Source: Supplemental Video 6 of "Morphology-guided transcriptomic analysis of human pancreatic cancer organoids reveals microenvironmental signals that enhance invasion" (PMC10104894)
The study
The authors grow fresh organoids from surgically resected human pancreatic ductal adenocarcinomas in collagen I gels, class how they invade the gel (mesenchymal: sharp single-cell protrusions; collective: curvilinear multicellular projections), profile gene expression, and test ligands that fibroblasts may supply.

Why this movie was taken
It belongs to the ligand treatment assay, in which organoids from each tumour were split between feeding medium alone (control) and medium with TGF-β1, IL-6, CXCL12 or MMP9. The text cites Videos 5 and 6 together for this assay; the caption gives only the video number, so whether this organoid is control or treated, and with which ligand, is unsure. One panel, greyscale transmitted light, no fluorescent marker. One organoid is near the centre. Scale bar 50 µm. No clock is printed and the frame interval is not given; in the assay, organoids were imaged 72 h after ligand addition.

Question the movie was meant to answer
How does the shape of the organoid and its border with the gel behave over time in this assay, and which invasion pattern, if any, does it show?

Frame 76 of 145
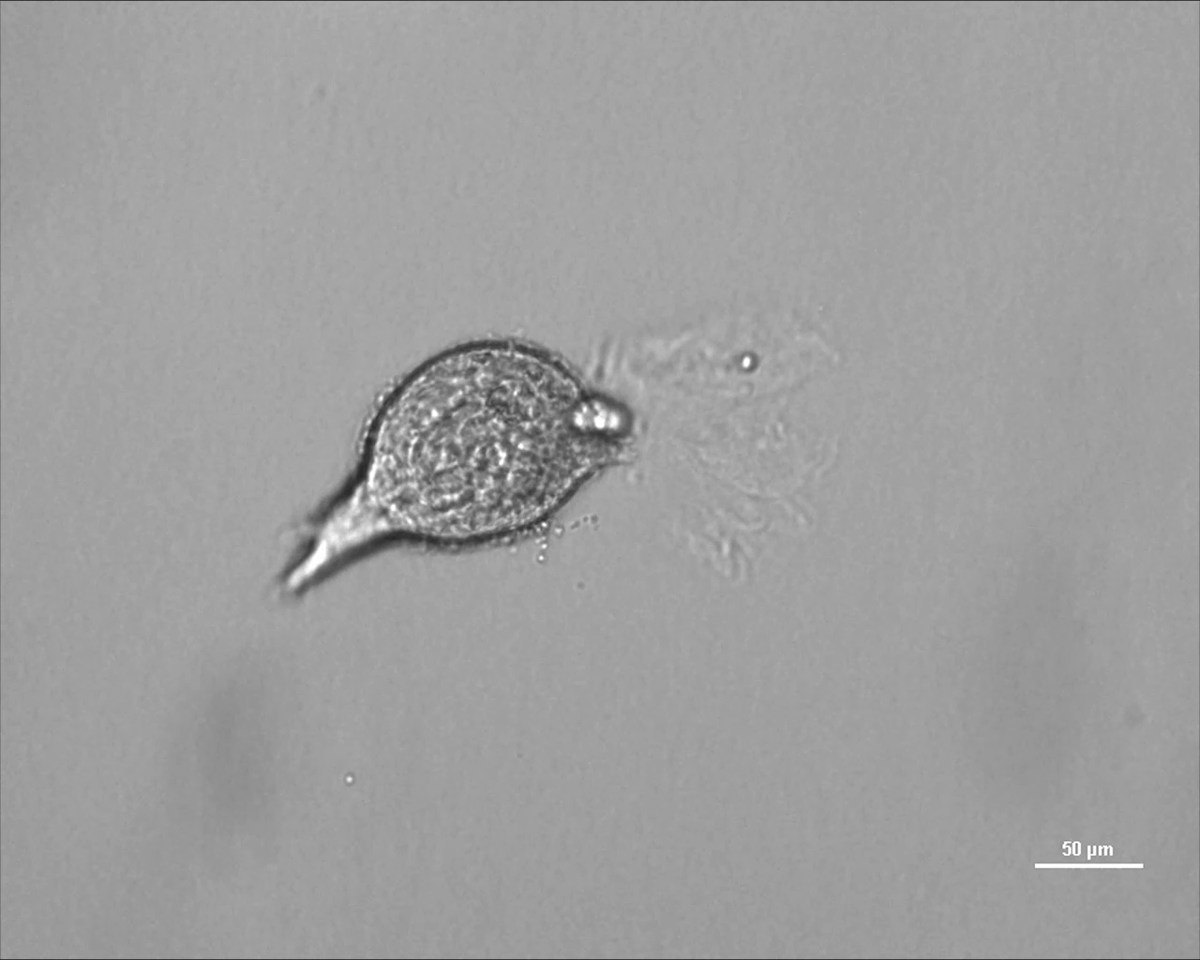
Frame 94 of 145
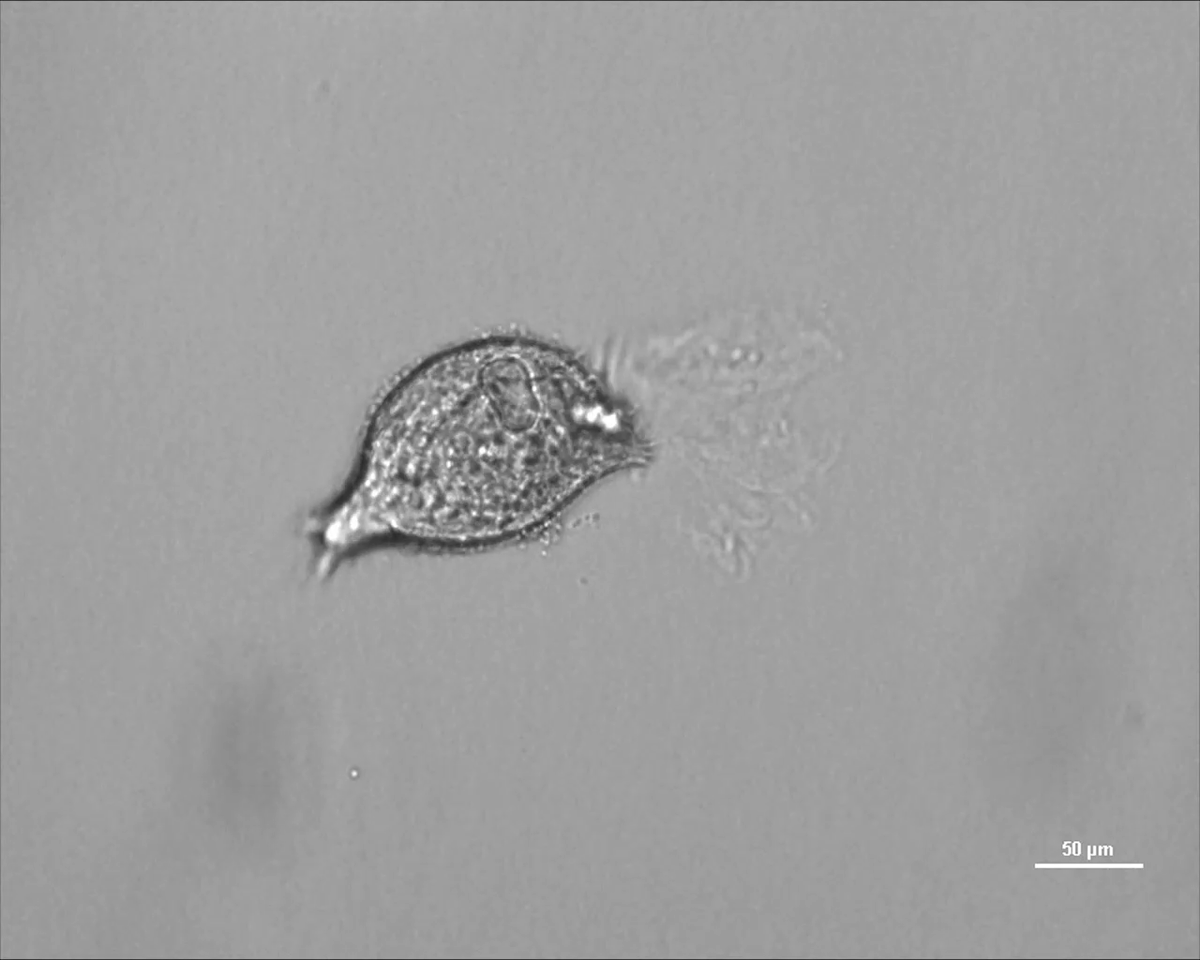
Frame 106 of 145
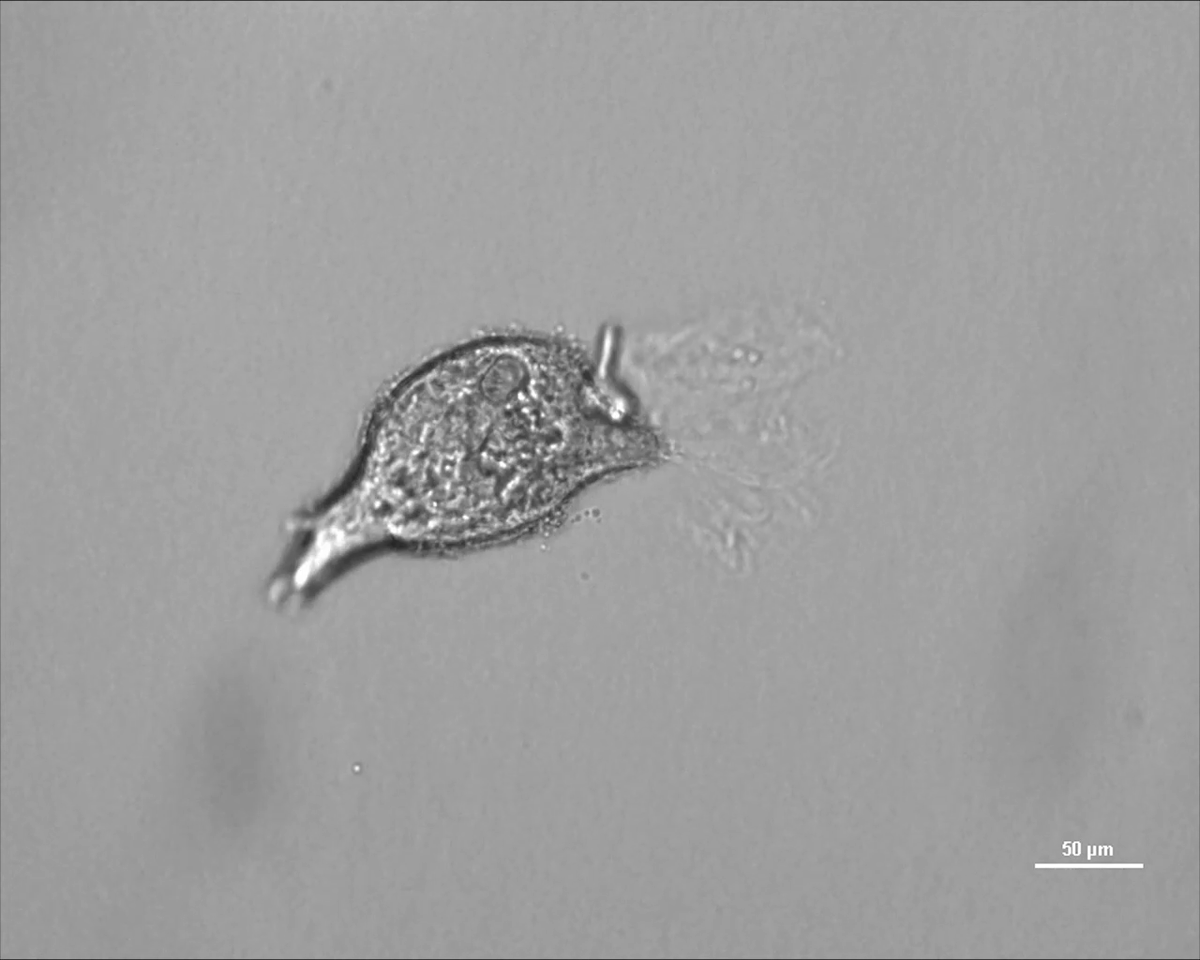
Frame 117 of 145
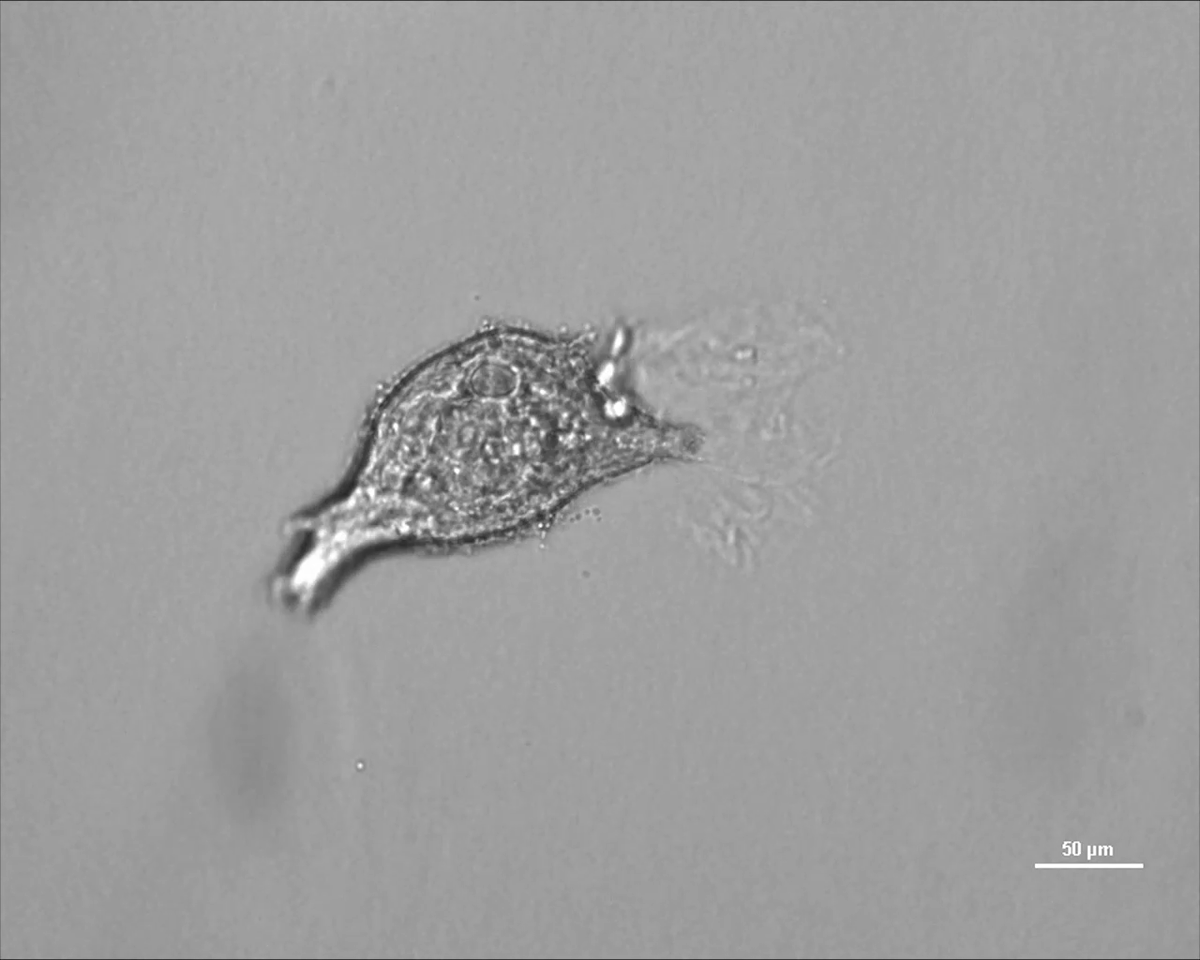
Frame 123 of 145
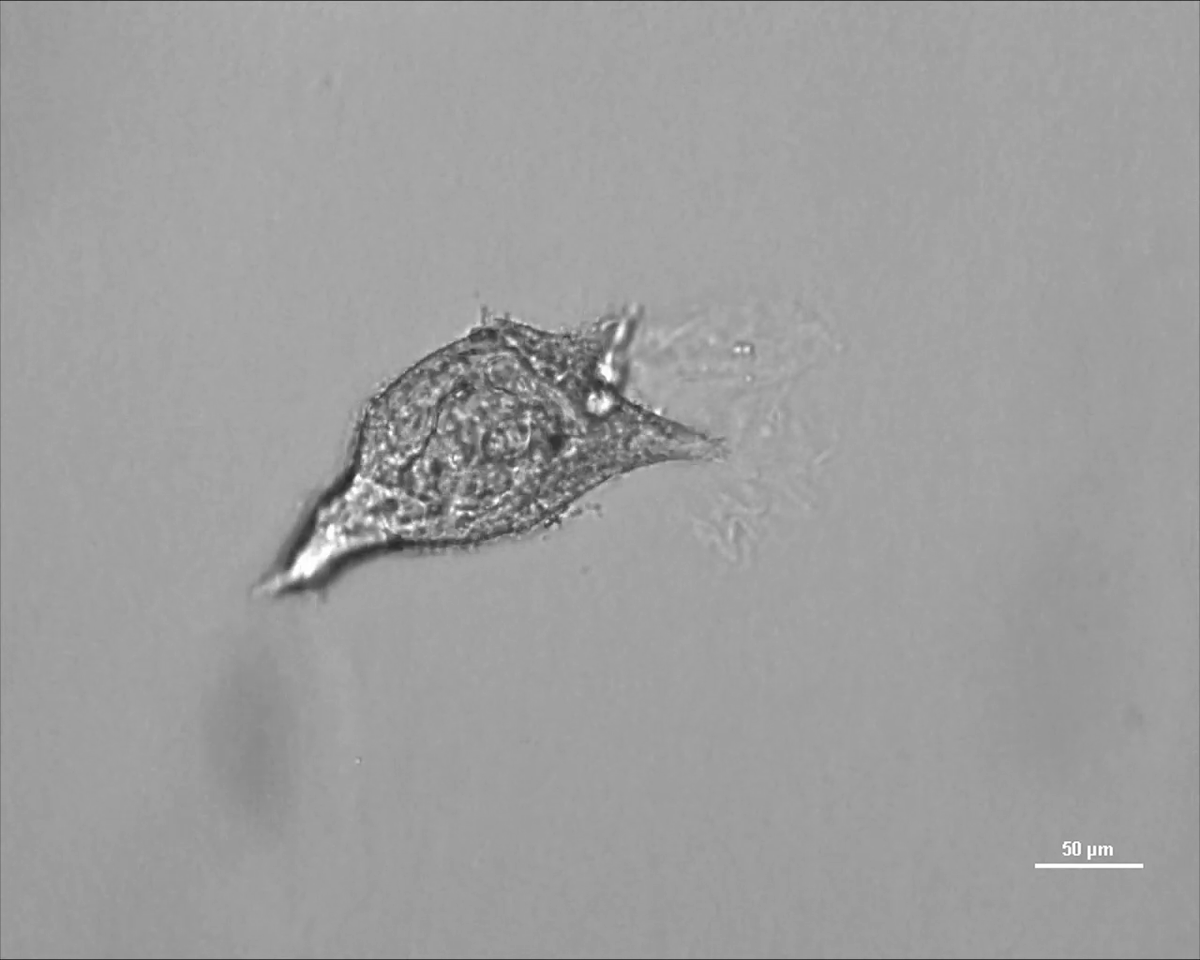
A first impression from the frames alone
A thick invasive neck collapses, leaves splayed prongs, and is rebuilt over the same path. Seen: the long neck present at frames 83-91 is a short forked stump with thin spikes at 94-95. Two long prongs lie along the former path at 99, and by 103-106 a thick neck again occupies it. Inference: invasion here is limited by holding grip rather than by making protrusions, and the lost front leaves an anchor, retraction fibres or a softened collagen track that is quickly reused. Known: cells can remodel collagen and later follow such tracks. The background classes describe static shape and do not include this collapse-and-refill cycle. An endpoint image at frame 94 would score the organoid as much less invasive than one at 91 or 106.

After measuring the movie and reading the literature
Tumour organoid's invading arm withdraws, then regrows in place
A lab-grown human pancreatic tumour pulled back about 25 µm of its invading arm and pushed it out again along nearly the same line, and one thinner arm on a second organoid from the same study did the same once.

First, what could not be tested: loss of grip, a collagen track, and exit from the focal plane all need z-stacks, collagen imaging or inhibitors, and the movie has one unlabelled plane and no clock. What follows is geometry.

The organoid has one dominant invasive pole, a tapered neck that lengthens for most of the recording. Around frames 91-96 it shortens sharply. Body-to-tip distance falls from 124.5 µm to 99 µm and is back at 122 µm by frame 103. This is one event: of seven dips deeper than 6 µm, the other six are 6.6-12.4 µm and brief. Registered to gel debris, the regrown neck points within about one degree of the old one and covers at least 95% of its footprint. Body sharpness and gel position stay steady, so stage drift and a gross focus jump do not explain it. About every third frame is a near-duplicate. The observation stands.

Two parts of the reading change. The prongs are mostly not remains of the lost neck. The upper one was already a side spur. The lower begins as a short spike on the stump and lengthens before the neck thickens around it. That is spike-led regrowth. And loss of grip is not shown: the neck withdrew over three to four time points, and neither body nor visible gel recoiled beyond noise, though the gel ahead of the tip has no texture to track.

Reuse of the path is weak evidence for a track. A third of the neck area beyond 85 µm never left, and the heading was just as constant before the collapse, so a persistent root predicts it. No channel or fibre is visible.

Supplemental Video 5, the only other movie opened, has one similar event. A thin arm drops from about 33 to 11 µm and returns to 33 µm, heading 62.6° before and 63-66° after. The body shrinks and the arm dims meanwhile, and another arm there gives no clean cycle. So there is one event in each of two organoids, with no claim on frequency or on ligand effect.

The paper uses these videos to say ligand treatment does not change invasion class, and plots end-point stills. I found no description of retraction. The nearest paper describes intermittent extension and retraction of narrow branches in murine PDAC organoids; mammary branches move back and forth within a stable collagen cage. What is left as new is a measured same-footprint refill in human organoids. The score swings about 0.2 units through the event, against ordinary three-step variation of 0.12 and a wider spread between organoids in the paper's plots, so the practical effect is modest.

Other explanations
1. Collagen track or softened channel guides refill: untested, about 35% as a contributor, compatible with the best explanation. For: near-identical footprint, similar heading in Video 5, stable collagen cages that outlast branch collapse in mammary organoids. Against: heading was as constant before the collapse, so a persistent root predicts the same; no track is seen. The texture test was uninformative.
2. Abrupt loss of grip with elastic recoil, and grip as the limiting step: untested, about 20%. For: largest tip drop in the movie. Against: staged fall; body centre and gel landmarks show no jump beyond noise, but those landmarks lie on the far side and the gel ahead of the tip is featureless.
3. Neck swings out of the focal plane: about 10%. For: the neck is phase-bright with a dark rim, so partly defocused. Against: no blurred remnant in the high-gain view, steady body focus, intermediate stages resolved. Only a z-stack would settle it.
4. Stage, duplication or splice artefact: under 2%; duplicates change time counts only.
5. Prongs are retraction fibres: about 15%. They should start long and shrink; the lower one starts short and lengthens.

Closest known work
Nearest: PMC9445099 (passages opened): murine PDAC organoids in collagen with 'back and forth cellular motion' and 'intermittent extension and retraction of one- to two- cell-wide branches' in the onset phase, plus plastic collagen remodelling. Same: tumour type, gel, retract-extend behaviour. What is left as new: human patient-derived organoids, and one measured collapse refilled over the same footprint (plus one in Video 5); the passages read do not describe that refill.
PMC8115695 (passages opened): human mammary organoids; discontinuous back-and-forth elongation, and a stable collagen cage that guides elongation and keeps its structure after branch collapse by Triton. Same: the proposed mechanism. Differs: normal mammary, collapse not spontaneous.
PMC10605924 (passages opened): spheroid protrusions 30-100 µm long extend and retract at 21-25 µm/h and may be followed by new ones; integrin α2β1 and myosin II involved. Differs: thin arms through basement membrane; same-path refill not described in the passages read.
PMC7281339 (passages opened): pancreatic lines in collagen; no retraction passage found.
PMC12123483 (not opened): human PDAC organoids, hypoxia and invasion.

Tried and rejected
Focus or drift as the cause. Prongs as retraction fibres: lower prong lengthens from the stump. Gel recoil: none beyond noise, but no texture ahead of the tip. Residual track from local texture SD: 2.5-2.7 in the vacated zone against 1.2-1.5 in controls, but 3.4-4.1 at f30-60, before the neck fully occupied it, so inconclusive. Regular cycling: rejected, 1 of 7 dips. Same heading as proof of a track: rejected, heading equally constant before collapse. Wide-band kymograph of Video 5 confounded by overlapping branches; replaced by a registered corridor, whose heading at f111-112 is unreliable (stump, coherence 0.44-0.76). The opposite pole of Video 6 shortens at f142-145 but the movie ends before any refill. A check gave no output and a check failed on a missing module; the work was redone in a check.

